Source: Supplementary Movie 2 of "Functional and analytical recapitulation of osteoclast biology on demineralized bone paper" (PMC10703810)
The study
The authors make thin (20 µm) slices of demineralized bovine bone ("demineralized bone paper") as a culture surface for bone cells. Mouse osteoblasts lay mineral on it for a week and are then removed with detergent, leaving a cell-free remineralized sheet (RdBP). Mouse bone marrow monocytes are cultured on it with RANKL and M-CSF so that they become osteoclasts, the cells that resorb bone.

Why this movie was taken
To follow osteoclasts acting on the mineral over time. Green is calcein, a dye bound to the mineral of the sheet. The monocytes in these cultures are described as coming from eGFP mice, but no separate cell colour is stated for this movie, so whether cells are visible is unsure. Two panels show two fields at different magnifications: scale bar 100 µm left, 200 µm right. Each has its own clock (hh:mm) from 00:00; the last frame reads 16:00 left and 36:48 right. Time-lapse by inverted fluorescence microscope, 10× objective, inside an incubator.

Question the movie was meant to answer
Does the calcein signal of the sheet change over time in each field, and if so where, and in what shape?

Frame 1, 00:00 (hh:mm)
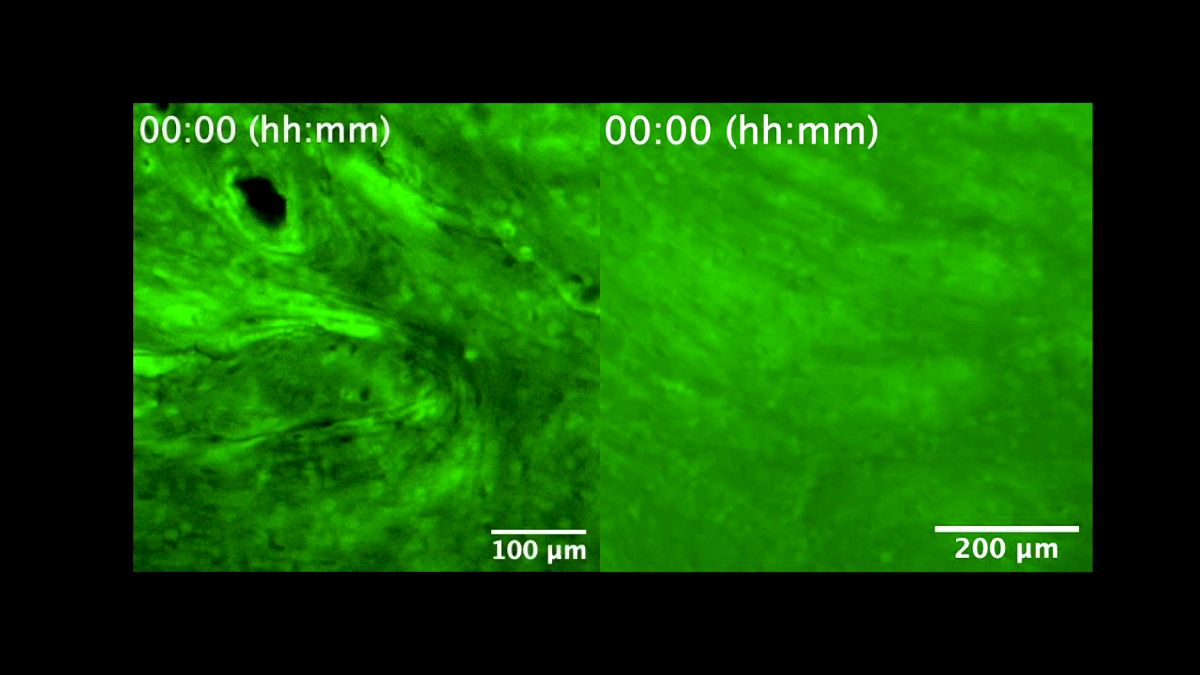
The mineral sheet is still largely continuous in both fields, so this is the baseline against which resorption will be judged. Osteoblasts laid this mineral on a collagen scaffold cut from bone, and bound calcein reports where it lies. In the higher-magnification field the calcein follows curved, lamella-like bands, suggesting that the new mineral copied the old collagen architecture. The one large void, about 50 µm across and wrapped by concentric bands, is probably a vascular canal in the original bone rather than a pit. The wider field has oblique streaks, no clear gaps, and one straight band, about 200 by 25 µm, where calcein is already some 10% dimmer than beside it. That band probably carries thinner mineral, and must not be mistaken later for a trench.

Monocytes given M-CSF survive and proliferate, and RANKL drives them to fuse into multinucleated osteoclasts. From other work, an osteoclast seals itself to bone with an actin ring, pumps acid through its ruffled border to dissolve mineral, and secretes cathepsin K to digest collagen. A stationary cell tends to dig a round pit and a crawling one a trench (PMC5482982), so the shape of any calcein loss could reveal how the cells behave. Uniform dimming would instead suggest bleaching or focus drift.

No osteoclast can be identified yet; small round bright spots could be eGFP monocytes or mineral clumps.

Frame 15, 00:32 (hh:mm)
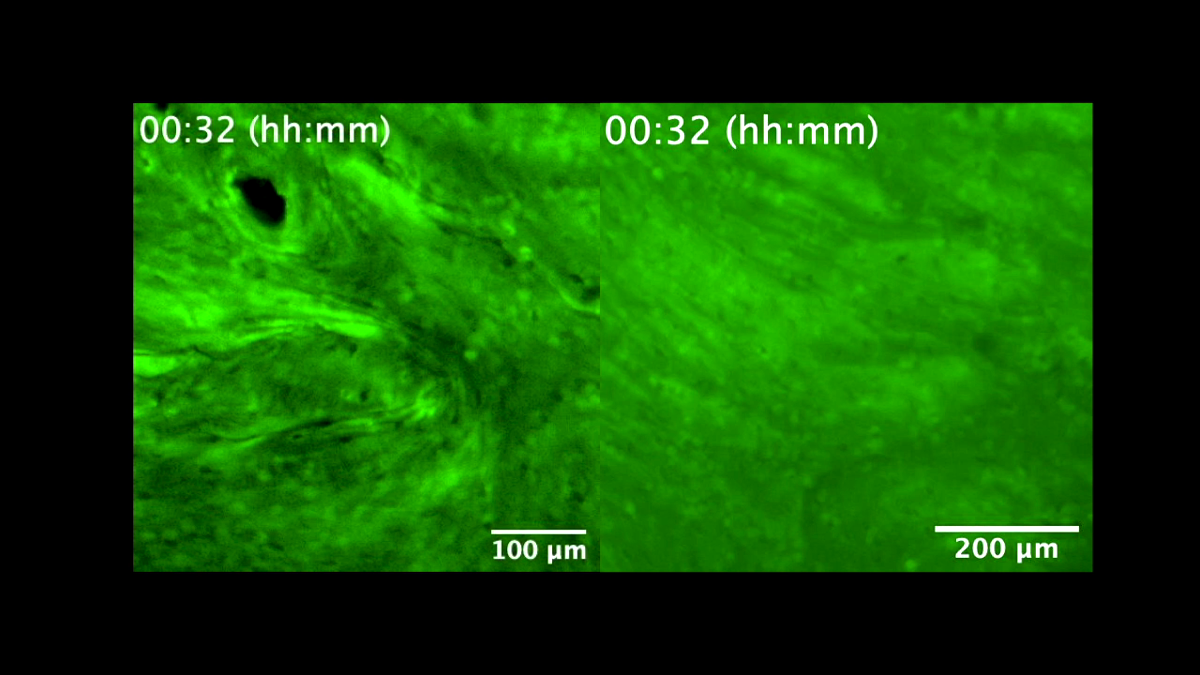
Little or no mineral has clearly been lost in this first half hour in the higher-magnification field. The lamella-like bands and the rim of the presumed canal keep their shape, so no osteoclast has cut a recognisable pit or trench there. One of two neighbouring round bright bodies along the oblique seam has faded while the other stays. A fixed mineral clump would be unlikely to do that, which slightly favours a monocyte that moved, though a focus change could do the same.

In the wider field, a diffuse dim patch roughly 30 µm across has appeared beside small bright bodies, its centre about 30% dimmer than the mineral around it. It could be an early site where an osteoclast is acidifying and dissolving mineral, releasing the calcein bound to it. The sheet came into sharper focus at the same step, but softer focus would only have blurred a patch of this size, not hidden it, so the dimming is probably new. Whether it is mineral loss is still a guess: true resorption should persist, deepen and gain a distinct edge.

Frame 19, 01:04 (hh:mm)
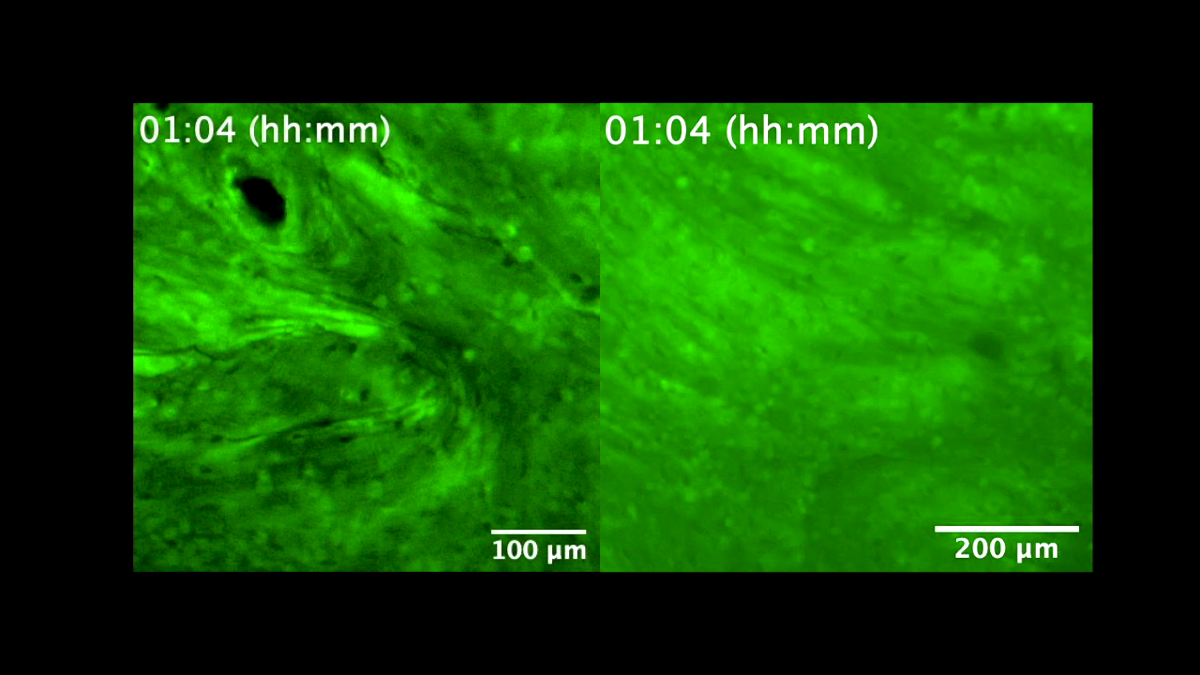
The strongest candidate for local mineral loss is in the wider field: the dim patch from the last note has stayed in place and enlarged to roughly 40 µm across, with a darker centre, while the sheet around it is no dimmer. Bleaching or uniform illumination drift would not single out and enlarge one spot, so this favours an osteoclast dissolving mineral there and releasing its calcein. The edge is still soft, the loss is partial and no cell is visible over it, so resorption remains probable rather than shown.

In the higher-magnification field, the bright lamellae and canal rim keep their outline, so no resorption front is evident. Small round bodies about 10 µm wide are clearer, including one near the tip of the brightest lamella that was not distinct before. Their size fits monocytes settling or crawling on the sheet, although a slight focus change could also reveal them. The small dark spots below that lamella were already present, and may be osteocyte lacunae.

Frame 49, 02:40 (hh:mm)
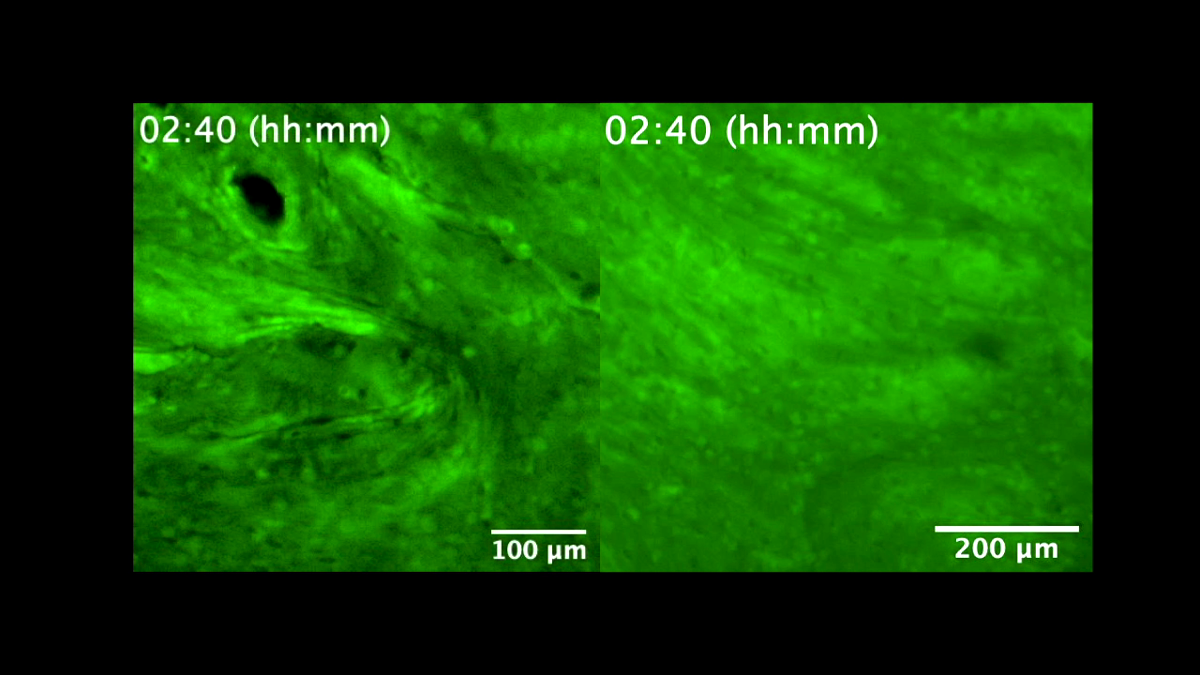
Osteoclast resorption has probably begun in the higher-magnification field. Just under the tip of the brightest lamella, one calcein-poor patch of about 45 by 20 µm opens within a single half-hour step, by 01:36, around the dark specks noted earlier, then darkens step by step to 02:40 while the nearby canal rim stays bright. Loss deepening in one place argues against bleaching or focus drift and fits an osteoclast acidifying a sealed area and dissolving its mineral. The fine mineral fringe along the lamella's lower edge is also lost, though the lamella itself largely survives. The specks were there from the start and similar ones nearby stay unchanged, so they may still be osteocyte lacunae that the pit has opened over.

Small bright bodies appear at changing positions inside the canal, where there is no mineral sheet, and a larger one beyond the lamella appears at 02:08 and is gone by 02:40. These are probably motile or loosely attached cells.

In the wider field, the dim patch roughly doubles in area between 01:04 and 01:36 and then holds its size to 02:40. That growth supports active resorption, with a possible pause afterwards.

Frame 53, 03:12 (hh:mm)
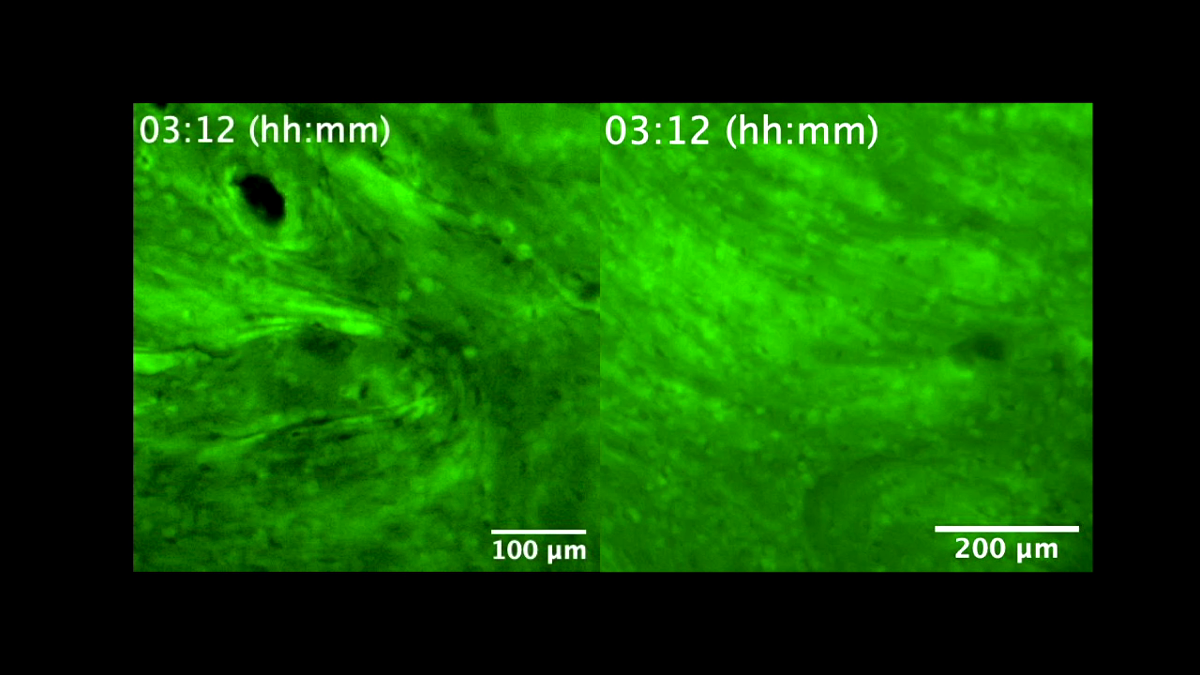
Resorption looks more likely in the wider field. The dim patch, which had held its size since 01:36, has darkened, gained a firmer edge and lengthened to roughly 70 µm, with a tapered extension on one side. Mineral beside it stays bright, so an osteoclast is probably dissolving mineral under its sealed zone and extending the pit sideways. Some of the sharper edge may be focus, because the sheet's streaks and a curved, osteon-like band also became crisper, but focus alone would not readily lengthen one patch in one direction. One step cannot yet separate a crawling cell cutting a trench from a pit widening unevenly.

In the higher-magnification field, the calcein-poor patch under the lamella persists at about 50 µm with little further spread, and the lamella above it survives. Mineral loss there has probably slowed, or is deepening without widening. No osteoclast body is distinguishable at either site.

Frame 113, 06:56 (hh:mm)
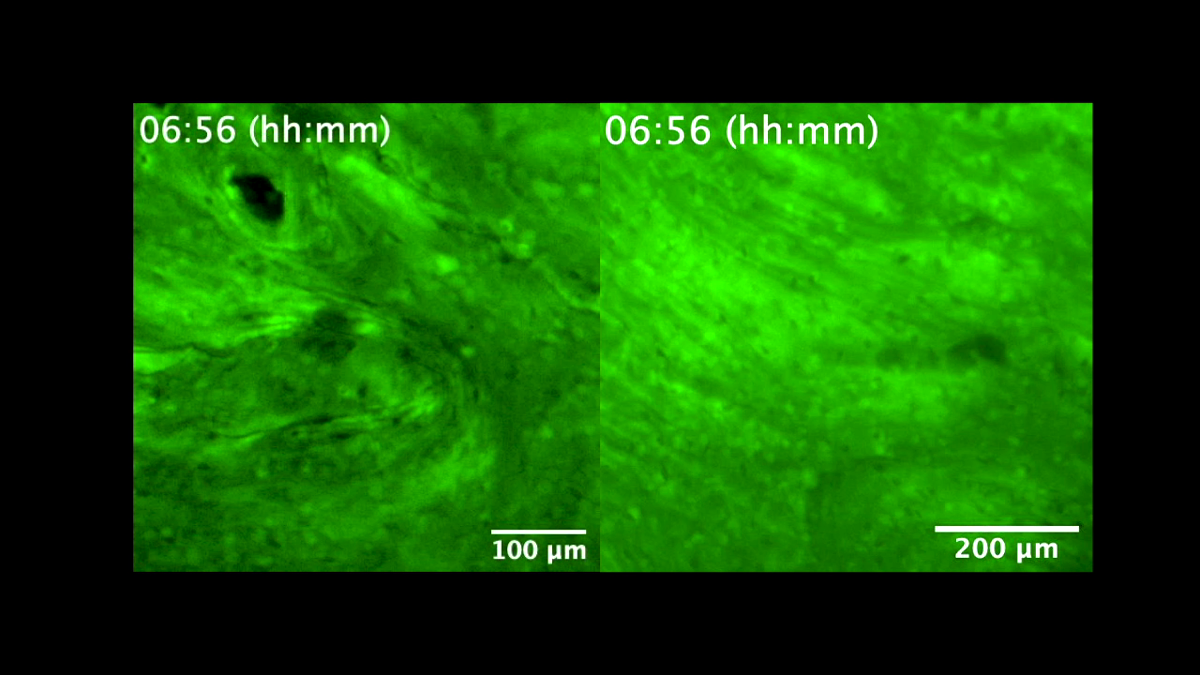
An osteoclast has now probably cut right through the brightest lamella in the higher-magnification field, so my last note's idea that this site had slowed was wrong. New calcein loss appears within the lamella by 03:44, and by 04:48 it has severed it, leaving the tip as an isolated bright island. About 20 µm of calcein-rich mineral was thus crossed in roughly an hour. After that the opening changes little, although the island shrinks. The new loss is a second rounded pit about 40 µm wide; a thin brighter line still separates it from the older pit, and together they span about 50 µm in each direction. This fits an osteoclast that stopped, resealed on adjacent mineral and dug again, which in other work leaves clusters of round pits (PMC5482982). Focus drift would not sever one lamella and spare its neighbours.

In the wider field, the pit persists with a more rounded outline. From about 06:24 a fainter row of dim patches darkens beside it, at first detached from it, so that the losses span nearly 200 µm by 06:56. The row lies along the straight band that was already slightly dim at the start, but it is darker than that band was, so mineral is probably being lost there too. That hints at a trench following thinner mineral, or at several cells resorbing separately.

Bright bodies also increasingly occupy the canal, probably cells.

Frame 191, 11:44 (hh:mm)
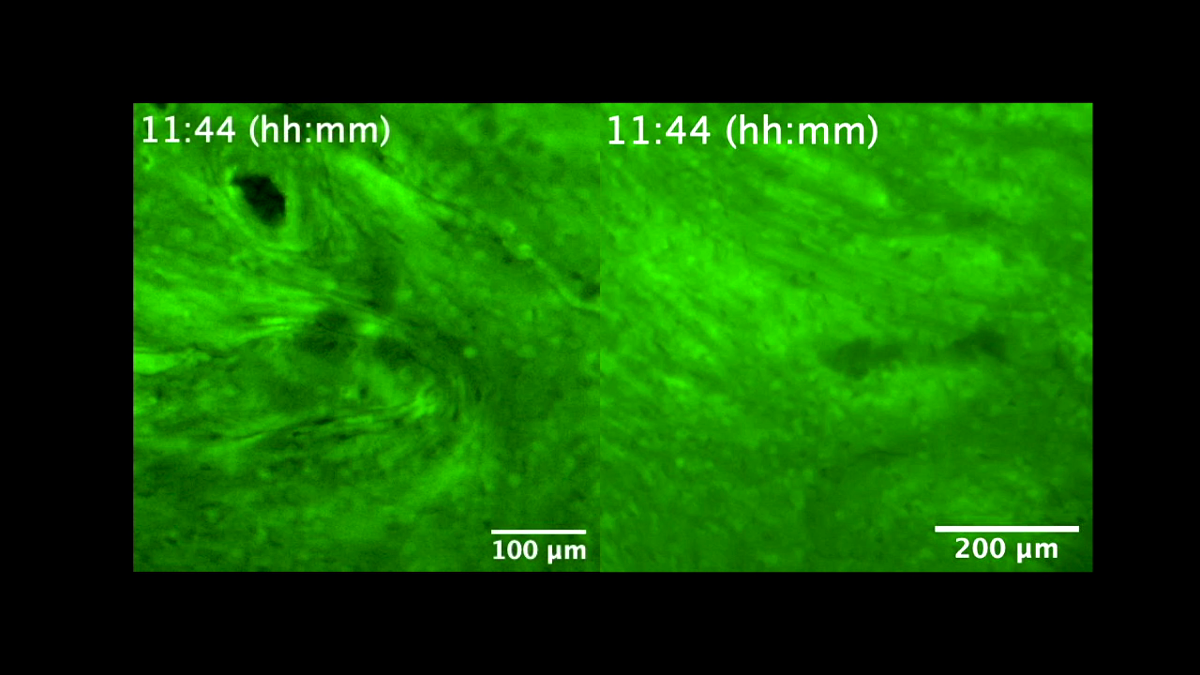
Resorption has probably moved along the track in the wider field. The row of dim patches deepens, and by 10:08 a broad calcein-poor area has formed at the far end from the first pit. By 11:44 the track is about 250 µm long, while the first pit looks paler. An osteoclast moving on and cutting a trench would explain this, as would a second cell. Removed mineral should not return, so the paling is either softer focus or calcein recovering from acid quenching after the cell left (a guess).

In the higher-magnification field, new calcein-poor patches grow beside the surviving lamella island and, from 08:32, across the seam above it. The older pit persists, so resorption has spread locally at several sites.

A bright body about 20 µm wide travels roughly 170 µm in under four hours, changing shape, then leaves view. It is probably an eGFP cell, and it leaves no mineral loss behind it. Bodies in the canal come and go, rather than accumulating as I suggested.

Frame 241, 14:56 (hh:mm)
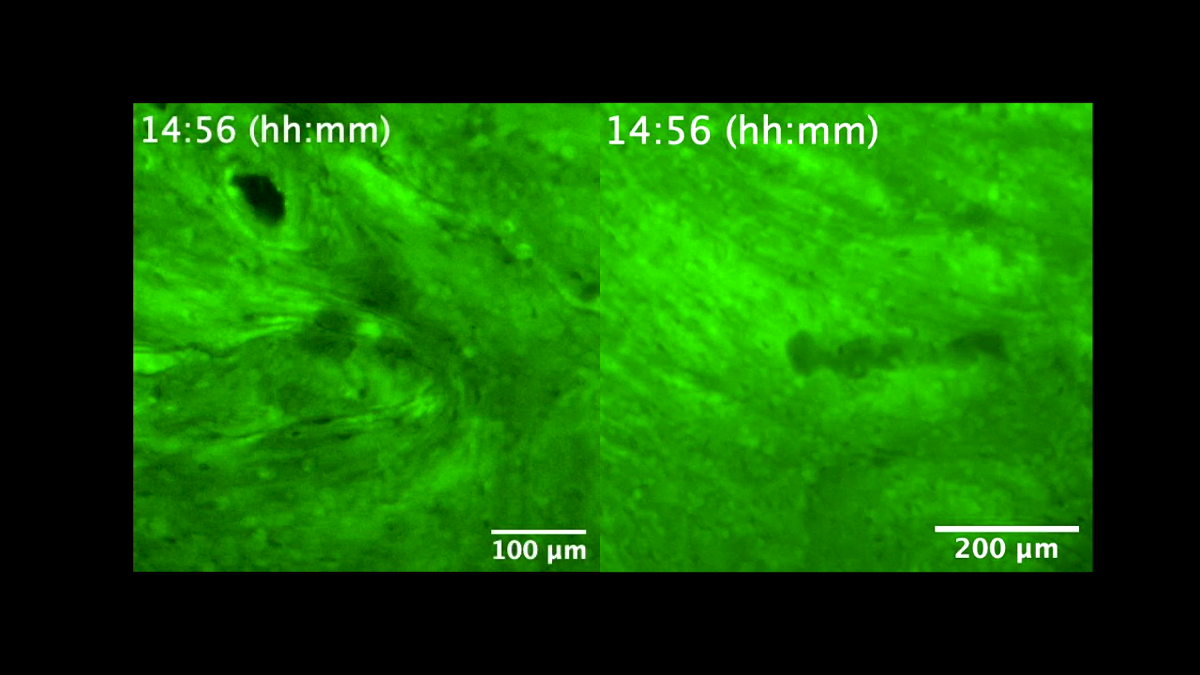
The wider-field track now lengthens steadily at one end, which strengthens the case for an osteoclast cutting a trench rather than separate cells each digging a pit. The front of calcein loss, away from the first pit, advances about 50 µm over these three hours, close to 16 µm per hour, and takes the track from about 250 to 300 µm. Around 12:48 it reaches the end of the band that was already slightly dim at the start, then breaks into bright mineral, where the loss is easier to see. By 14:56 it is a dark, rounded lobe about 55 µm across. The lobe probably marks the sealed, acidified zone of a cell moving forward. It is darker than the loss just behind it, which would fit my guess that acid quenches calcein under the cell, though a deeper pit would look the same.

In the higher-magnification field, the patch above the lamella island darkens and broadens to roughly 50 µm, mostly between 12:16 and 13:52, while the patch beside the island and the older pit look paler. Resorption there has probably shifted to a new site. An elongated bright body, probably a motile cell, appears at 12:16, shortens and is gone by 13:52, leaving no obvious mineral loss.

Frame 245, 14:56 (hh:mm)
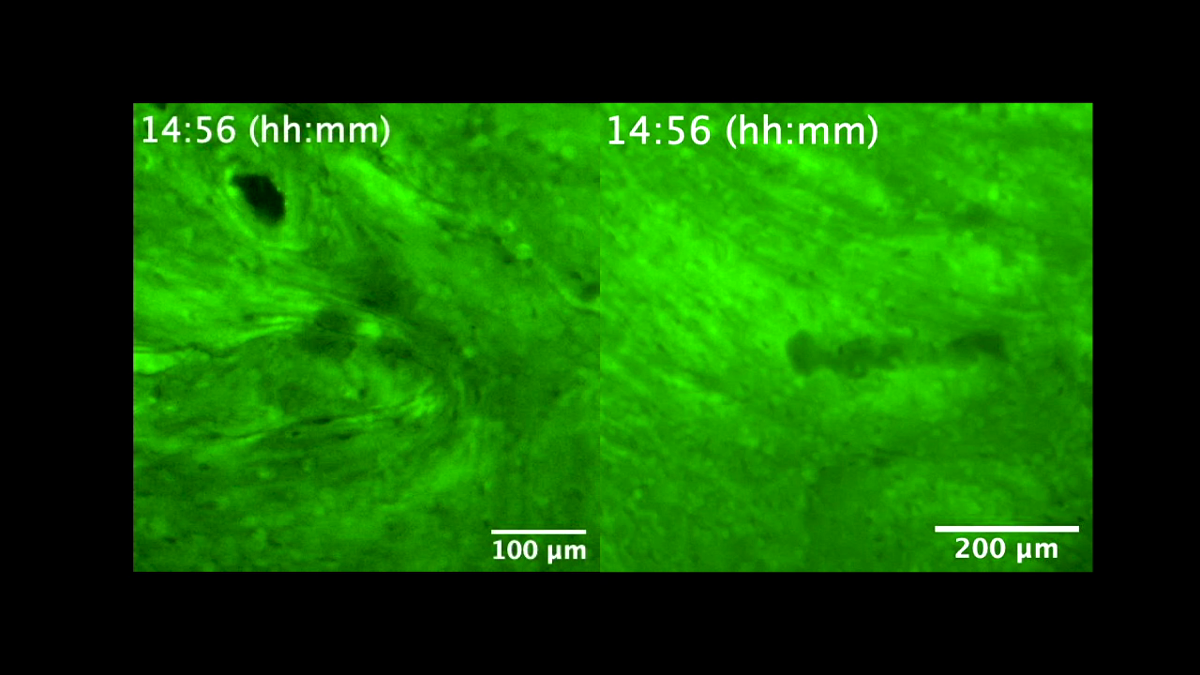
The resorption sites are unchanged because no time has passed: both clocks still read 14:56, so this is the same time point held on screen. The calcein-poor lobe at the leading end of the wider-field track, the older pit and the patch above the lamella island all keep their outlines and darkness. This says nothing about whether the osteoclasts have paused. The test of the trench idea is still whether that lobe advances into bright mineral at the next time point while the loss behind it stays in place.

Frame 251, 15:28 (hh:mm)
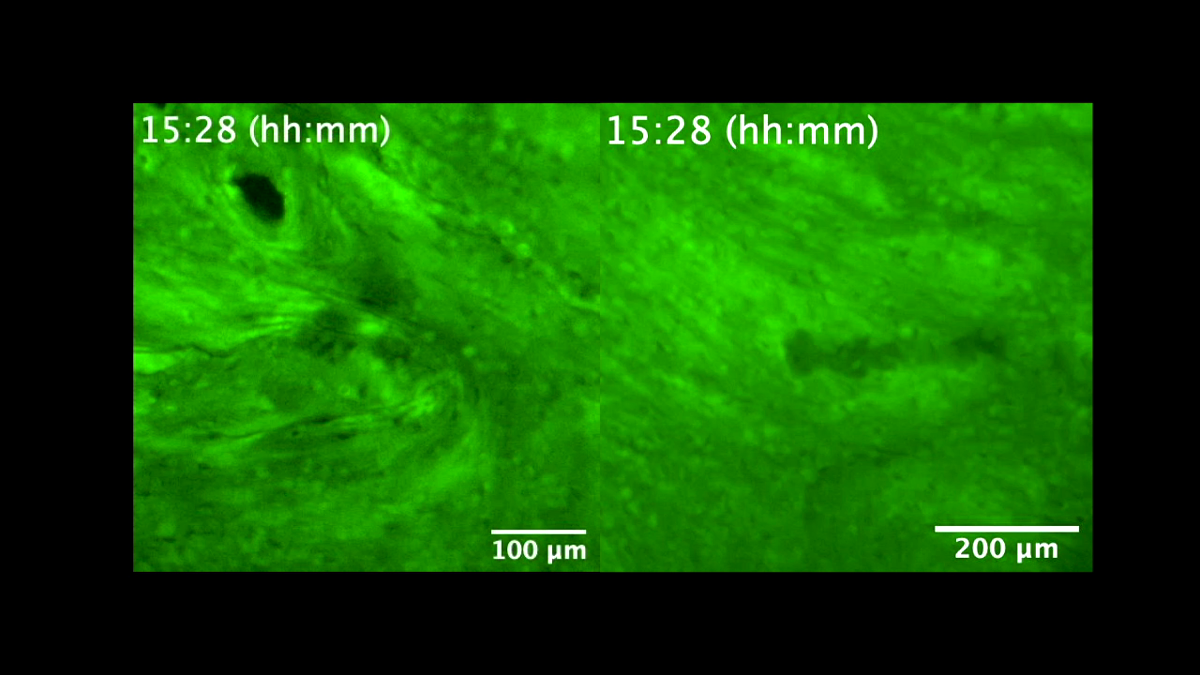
The leading end of the wider-field track has barely advanced, so the trench idea gains little new support in this half hour. At the pace of the previous hours an osteoclast would have cut about 8 µm further; the front moves roughly 4 µm, close to the limit of what can be told, and becomes a little blunter. The track remains about 300 µm long. The cell may have slowed to dissolve mineral where it is sealed, but one interval is too short to tell.

The lobe is still darker than the narrow loss just behind it, so my guess that acid quenching marks the cell's position is neither strengthened nor weakened. The first pit looks paler and more broken, but the whole sheet in that field dimmed in the same step, so a focus or illumination change could explain both.

In the higher-magnification field, the pits around the lamella island and the patch above it persist without clear spread, consistent with lasting mineral loss.

